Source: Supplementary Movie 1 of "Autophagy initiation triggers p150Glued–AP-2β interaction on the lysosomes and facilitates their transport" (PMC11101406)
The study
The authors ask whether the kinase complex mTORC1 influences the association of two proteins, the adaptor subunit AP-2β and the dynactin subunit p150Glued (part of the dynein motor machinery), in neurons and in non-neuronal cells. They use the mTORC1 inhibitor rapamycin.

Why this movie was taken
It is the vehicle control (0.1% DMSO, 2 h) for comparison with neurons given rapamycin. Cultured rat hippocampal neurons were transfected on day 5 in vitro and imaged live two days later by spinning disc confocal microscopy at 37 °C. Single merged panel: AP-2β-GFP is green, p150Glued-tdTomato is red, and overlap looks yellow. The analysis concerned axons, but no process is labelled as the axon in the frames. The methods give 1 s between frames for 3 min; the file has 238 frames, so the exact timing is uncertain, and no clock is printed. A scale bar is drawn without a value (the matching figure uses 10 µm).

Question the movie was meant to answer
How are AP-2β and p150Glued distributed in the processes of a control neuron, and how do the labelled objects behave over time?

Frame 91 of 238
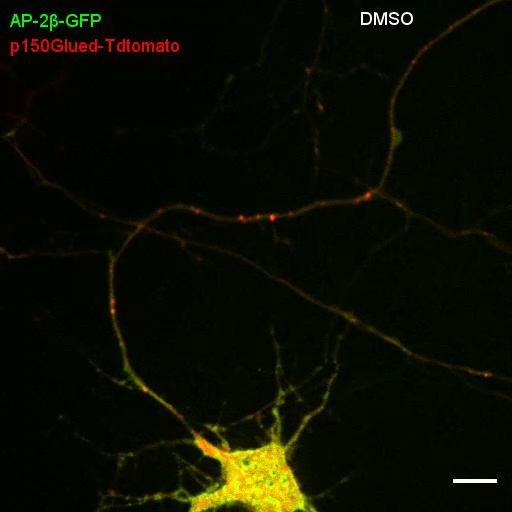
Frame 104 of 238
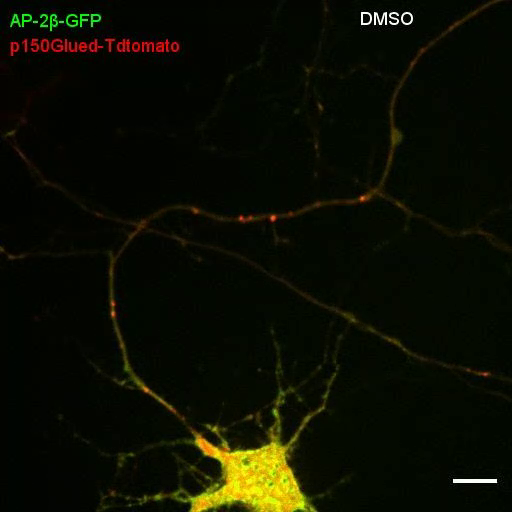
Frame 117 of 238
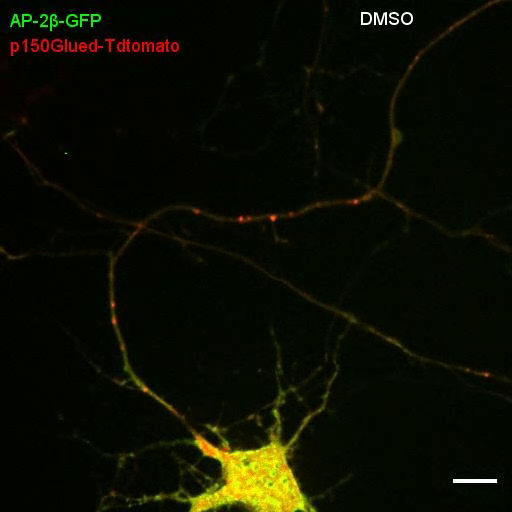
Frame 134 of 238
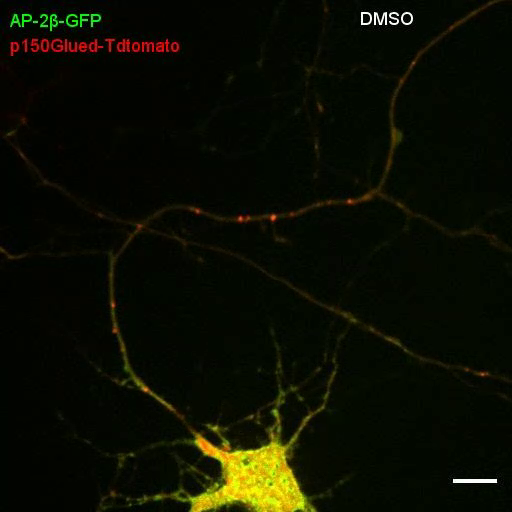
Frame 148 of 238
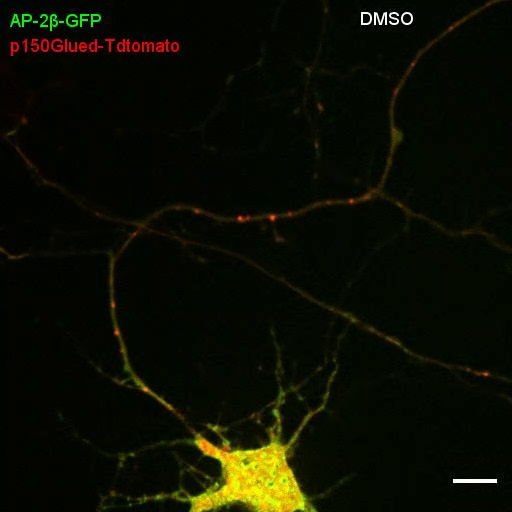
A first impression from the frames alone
Two distant, long-stalled p150Glued clusters start and stop creeping somaward in nearly the same window. Seen: both clusters make most of their net somaward progress in about frames 91-134 and are nearly still by 148. The branch-point cluster starts slightly earlier. The two midway spots between them and the other pair member hold, so bulk sliding of the whole axon does not explain it. The creeps are also alike, at about 0.1-0.2 µm/s (10 µm bar, 1 s frames). Inference: a cell-wide change, such as a calcium or energy fluctuation, kinase activity or a change in microtubule tracks, could briefly release or strengthen motors on heavily loaded clusters. Only two clusters are involved, so coincidence remains likely enough to need testing. The notes describe each move but do not link them.

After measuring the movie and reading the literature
Two axon clusters creep together; chance not excluded
In one neuron, 2 of 6 bright protein clusters, about 75 µm apart on one axon, start creeping toward the cell body within seconds of each other, but clusters there start and stop at various times and a match this close turns up by chance about one time in nine to one in four.

This is one axon of one neuron, with no calcium, energy or kinase reporter and no second control movie, so no cause can be tested.

The axon carries bright dynactin (p150Glued) clusters that mostly sit still while smaller objects run toward the soma. The first reader noticed that two clusters, one at the distal branch point and one in a pair near the soma, creep in nearly the same window. Tracking on a straightened kymograph confirms this for 2 of 6 bright clusters: runs in frames 95-131 (4.6 µm) and 99-139 (5.4 µm), half-way points 9 frames apart, 75 µm apart.

The movement is real. Drift is below half a pixel. The clean landmarks hold within 1.5 px; two noisier windows suggest up to 2.75 px, far less than the 20-24 px moves. Two midway clusters do not run, and the proximal partner shifts only 2.5 px. Compression adds one small refresh jump at frame 106 but motion is steady between key frames, and the authors' crop gives the same branch timing.

The proposed link is not supported, though not excluded. Allowing for having picked the best pair, the match arises by chance 22-27% of the time on velocity and 11-22% on start times; without that allowance it is 4-8%. The moving fraction of 14 objects does not fluctuate beyond shuffled tracks (p=0.18). A third bright cluster makes the same creep alone at frames 177-206, and the proximal partner barely moves, which suggests local control.

One result leans the other way. Six of 15 objects start in frames 86-99, and a scan counting each object once gives p<0.05 at 4 of 11 settings, down to 0.003, but 0.09-0.62 at the other seven. It was examined after looking and depends on threshold. The rapamycin neuron shows no bunching beyond chance (p=0.12; best pair p=0.06). I leave about 15% for an axon-wide permissive change.

The source paper's Fig. 1C plots the branch cluster's step but, by spacing, not the proximal pair; no timing analysis was found. Neurofascin in Fig. S1A marks what appears to be this process as the axon. Known biology suffices: AP-2/dynactin cargo moves somaward, paused vesicles restart at random, and several dyneins share load at random. Calcium can speed other axonal vesicles, so the idea is plausible but unshown here. Ordinary stop-and-go transport with a coincidence is the best reading.

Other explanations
1. Axon-wide permissive change (calcium, energy, kinase): about 15%. For: 6 of 15 objects start in frames 86-99 (d295 at 86, h445 at 87, f380 at 92, branch at 95, proximal and l690 at 99), with scan p<0.05 at 4 of 11 settings. Against: not robust to threshold or window; three bright clusters (314, 361, 391 px) do not respond and the proximal neighbour moves only 2.5 px; whole-population tests are null; l690 was already in motion; cause untested.
2. Local axon stretch or drift: about 2%. For: two landmark windows gave apparent shifts of 2-2.75 px. Against: the moves are 20-24 px, the clean landmarks hold within 1.5 px, and static neighbours lie 4 px from the proximal mover.
3. Compression artefact near key frame 91: about 2%. For: key frames at 91, 106 and 121, with one 1.14 px step at 106 in the proximal track. Against: steady motion between key frames; the crop gives the same branch timing (it shares the recording and key-frame spacing, so is only a partial check).
4. Shared microtubule event: about 1%. Against: 75 µm separation with non-moving clusters between. Untested directly, as microtubules are not labelled.

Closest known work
Nearest opened for the behaviour: PMC5385568 (passages). AP-2 and p150Glued/dynactin carry LC3/TrkB autophagosomes somaward at about 0.4-0.5 µm/s, with stationary puncta. Same cargo class and direction; here the creeps are slower (0.11-0.14 µm/frame). Left as new: only the timing match of 2 clusters in 1 axon, which is not beyond chance.
Nearest opened for the proposed cause: PMC9718525 (passages). Neuropeptide vesicles in vivo pause at synapses and speed up with raised axonal calcium. Different cargo, and calcium was measured.
PMC7873188 (passages): vesicle pauses at microtubule ends in C. elegans axons fit one rate constant, i.e. random local release; different cargo and time scale.
PMC4674899 (passages): up to 7 dyneins share load at random on axonal endosomes; stalls there were laser-induced.
PMC11101406: source paper, opened. Other search hits were not opened.

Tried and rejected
Drift and soma shift; axon stretch by landmarks; key-frame quantisation; circular-shift tests of the pair, best-of-family and population. Onset scans: the first used a hand list with runs of one object counted separately; repeated with one count per object, shifted within tracks, over 11 settings. Toy start-time simulation. Rapamycin neuron as base rate (r3 and r4 partly follow one merged object, so r4 was left out of the scan). Other neurite: brightest spot shows no start at 86-110. The junction landmark was too poor to use. The apparent backward step of c252 near frame 97 is a track swap.

